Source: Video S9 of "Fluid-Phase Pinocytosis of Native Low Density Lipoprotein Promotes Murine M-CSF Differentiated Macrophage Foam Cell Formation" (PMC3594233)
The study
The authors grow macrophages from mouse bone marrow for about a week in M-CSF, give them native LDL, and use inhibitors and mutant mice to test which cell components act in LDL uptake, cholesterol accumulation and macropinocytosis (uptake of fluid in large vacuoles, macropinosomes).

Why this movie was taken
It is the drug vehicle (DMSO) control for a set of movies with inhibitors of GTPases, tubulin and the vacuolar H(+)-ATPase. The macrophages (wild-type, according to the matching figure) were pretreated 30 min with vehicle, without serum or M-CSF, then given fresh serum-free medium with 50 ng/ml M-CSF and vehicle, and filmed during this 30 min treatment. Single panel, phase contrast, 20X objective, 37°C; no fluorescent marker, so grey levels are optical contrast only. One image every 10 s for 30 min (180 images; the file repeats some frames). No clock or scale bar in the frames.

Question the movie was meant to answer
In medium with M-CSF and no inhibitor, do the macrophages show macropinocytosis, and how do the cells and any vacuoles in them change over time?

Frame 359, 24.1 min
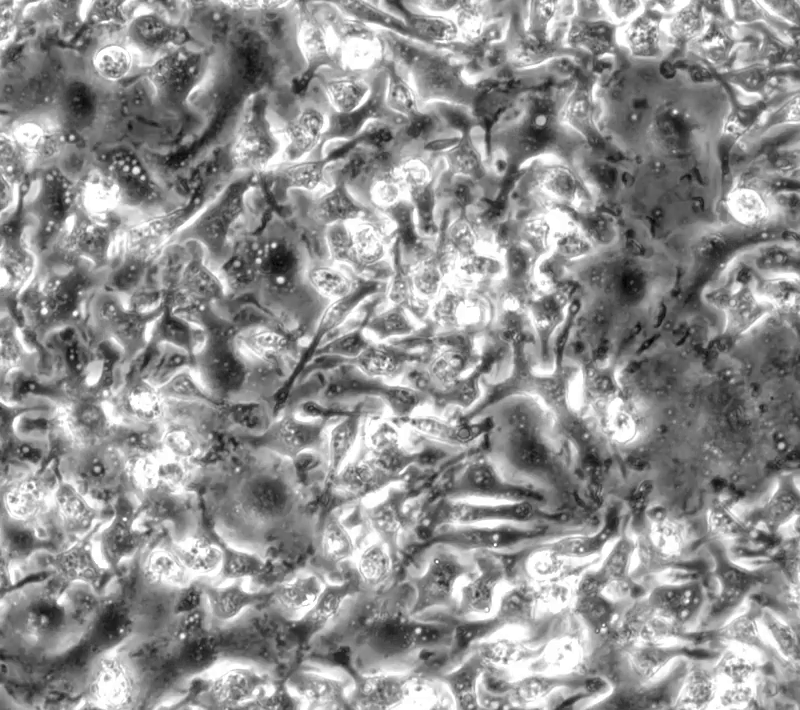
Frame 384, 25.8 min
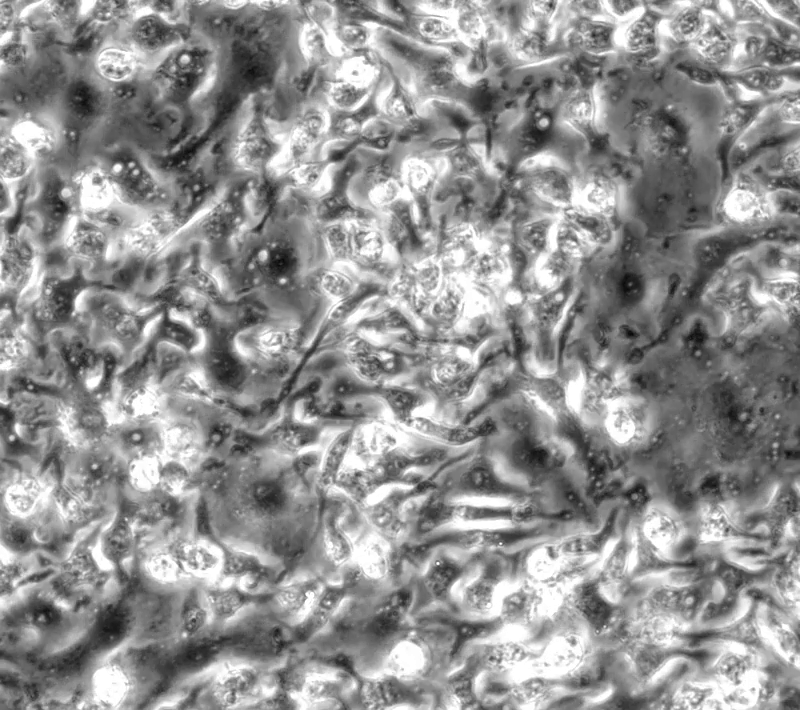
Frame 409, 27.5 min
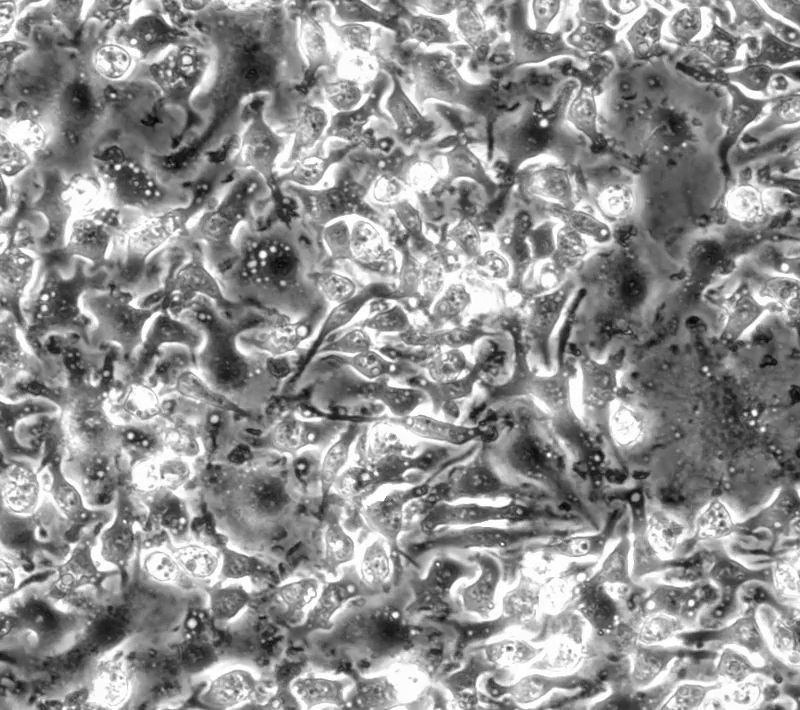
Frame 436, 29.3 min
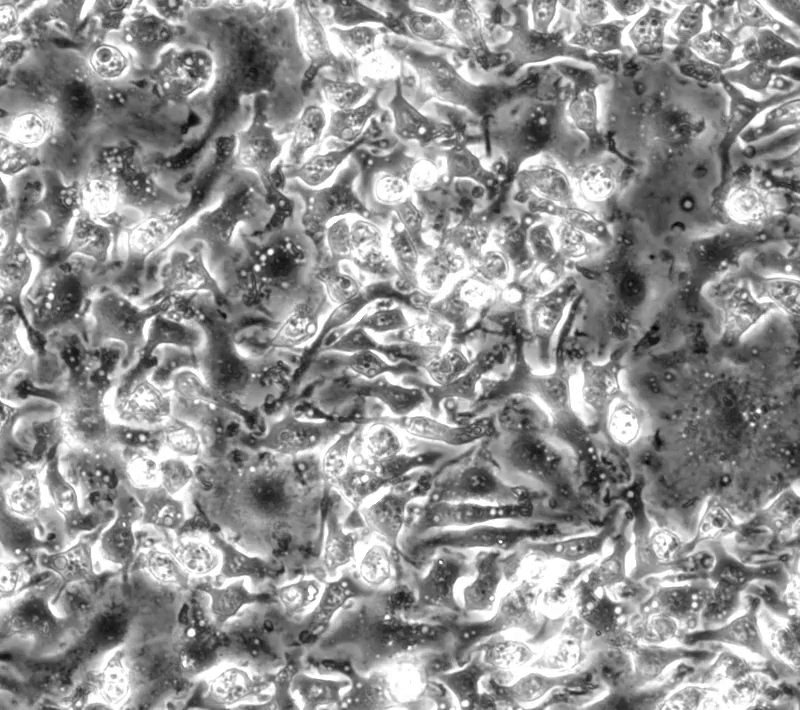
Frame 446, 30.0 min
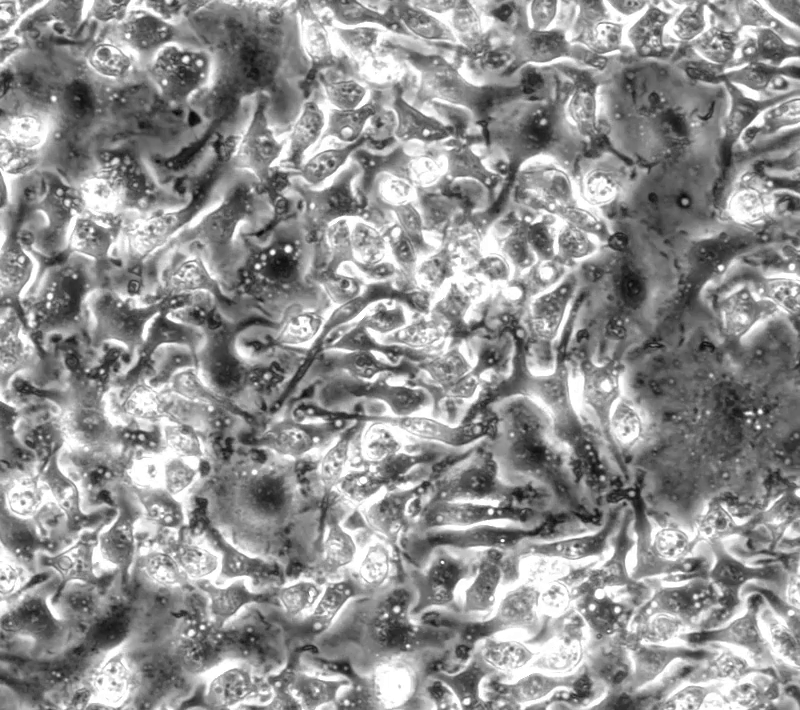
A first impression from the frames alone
Two vacuoles fuse into one about 1.4 times as wide as either parent: membrane area or volume conserved?. Frames and notes: two similar vesicles touch at about 25.3-25.6 min and are replaced by one oval vacuole at 25.8 min, about 1.4 times as wide as either. It is still the largest body beside the nucleus after the refocus at 27.2 min. Geometry: two equal spheres that fuse with conserved volume give a width ratio of about 1.26; conserved membrane area gives about 1.41. Inference: if the ratio survives rounding, the vacuole either gained fluid or kept its membrane without tubulating it away. It may also simply have been measured while still oval, flattened or slightly defocused. The film contains many such fusions, so it could test whether macropinosome fusion conserves membrane or volume.

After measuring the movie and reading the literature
Merged vacuole's extra width mostly unrounded shape
Two fluid-filled vacuoles in a mouse macrophage do merge, but the merged one is about 1.4 times or more as wide as a parent mainly along its long axis and only for about 20 seconds, so this film gives no good evidence that merging vacuoles take in extra fluid or keep all their membrane.

A macrophage fed M-CSF drinks medium into large vacuoles that drift towards the nucleus, meet and merge. The first reader measured one product at 1.4 times a parent's width, which would suggest that membrane was kept and fluid gained. What this film cannot do should come first: the test between conserved volume and conserved membrane needs a known blur or z-stacks, and simulation shows that moderate blur makes the two predictions overlap.

The merger is real. Two bright round bodies touch in frames 379 and 381, and one oval body replaces them in frame 384. With both axes averaged at half maximum, the product is 1.33 and 1.32 times a parent in the first two images, 1.16-1.21 in the next four, and about 1.03 after refocus. Along the long axis it is 1.52 and 1.41, along the short axis 1.16 and 1.22. A stricter threshold gives 1.40 and 1.37 for the averaged width, a looser one 1.28; from the third image on all three give 1.23 or less. So 1.4 describes mostly an unrounded body, for about 20 s. Focus was drifting, but an unfused neighbour did not widen; it shrank by about 12% up to the refocus. Allowing for that, the target averages about 1.2, close to the 1.26 of conserved volume. The first reader's refuting condition is met.

I then measured 24 mergers chosen by eye in S9, S1, S5 and S12. Relative to added volumes, the products have median 1.03 at 10 s and 0.97-0.98 from 30 s; per event 0.99, 95% interval 0.94-1.04. Seventeen of 24 are nearer the volume law or below it, one is midway, and six are nearer or above the area law, two of these being failed segmentations. At 10 s the split is less clear: 14, 1 and 9. The scatter is wide, and the search rule favoured large products. Area conservation predicts 1.09-1.12 without blur, but with 1.5 px of blur it also covers 0.99. I therefore put rough volume conservation at about 65% and area conservation at about 20%. Mechanism, membrane fate and fluid flow are untested.

The source paper describes no mergers between vacuoles; the matching still, Fig. 7A, only points to vacuoles. The behaviour is old knowledge: Lewis saw pinosomes fuse and shrink in 1937, as quoted in PMC8261248. Macropinosome fusion is noted in PMC8355319, shrinkage by ion loss is shown in PMC9203271, and lysosome coalescence at unchanged total volume in PMC8610251. I found no size comparison for single macropinosome fusions in the passages read, and this film does not supply a decisive one.

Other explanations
1. Oval, unrelaxed product measured along its long axis: long 1.52/1.41 against short 1.16/1.22. Very likely the main contributor to the 1.4 (85%); part of the best explanation.
2. Defocus broadening: for, focus was drifting; against, the unfused neighbour did not widen in the same images (6.6, 6.4, 6.5 px at f381, 384, 386). Minor contributor, about 20%. The dim, ringed product at f394-401 is focus-affected.
3. Membrane area conserved, with fluid inflow: for, 1.32-1.33 in the first 20 s (1.40 at the 60% threshold), 6 of 24 pooled events nearer or above the area law, and blur of 1.5 px or more could hide it; against, in the target it is gone by 30 s and the product shrinks to a parent's width. About 20%.
4. Transient flattening (wide in xy, thin in z) at constant volume: would give a short excess; untestable without z. About 25% as a contributor.
5. A third small vesicle joining in the 10 s gap: not seen, not excluded; about 10%.
6. Overlap in projection, not fusion: against, one body persists from f384 through f416 and no pair separates; <5%.

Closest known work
Nearest, passages read: PMC8261248, a review with its own video quoting Lewis 1937 that pinosomes 'several fuse to form larger ones', move centrally and 'slowly shrink'; also cites septin-dependent macropinosome fusion (Dolat and Spiliotis 2016, not opened). Same phenomenon; no parent-product geometry in the passages read.
PMC8355319 (passages): lattice light sheet of macrophages, mentions tubulation and fusion between adjacent macropinosomes; its subject is formation.
PMC9203271 (passages): M-CSF-triggered macropinosomes in bone-marrow macrophages shrink to about 20% of volume from 5 to 15 min through Na+/Cl- loss; accounts for shrinkage, no parent-product comparison seen.
PMC8610251 (passages): lysosomes coalesce under apilimod with total lysosome volume unchanged, in RAW macrophages; population level and lysosomes, not single macropinosomes.
PMC9282455 (passages): yeast vacuole fission, remote. PMC6031331 not in the open collection.
Left as new: only a rough size comparison for 24 fusions, which does not settle the law.

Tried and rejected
Joint Gaussian fits failed on the product, which has a flat top and later a ring; replaced by half-maximum area at three thresholds. The first fusion finder returned mostly halo edges; a roundness filter and selection by eye followed. Selection is not neutral: candidates had to show a blob scale at least 1.1 times the larger parent's, which favours large products, and I viewed only the strongest candidates (6 of 54 in S5, 26 of 43 in S1). Two events with ratios >1.4 are failed segmentations, kept in the all-event median; five events below 0.90 include pairs where one 'parent' is already larger than the product, likely mis-segmented. Saturation at 255 enlarges half-maximum areas of bright parents and products alike; net direction unknown. Not run: blur calibration, refitting by event at a measured blur, S3 scan.

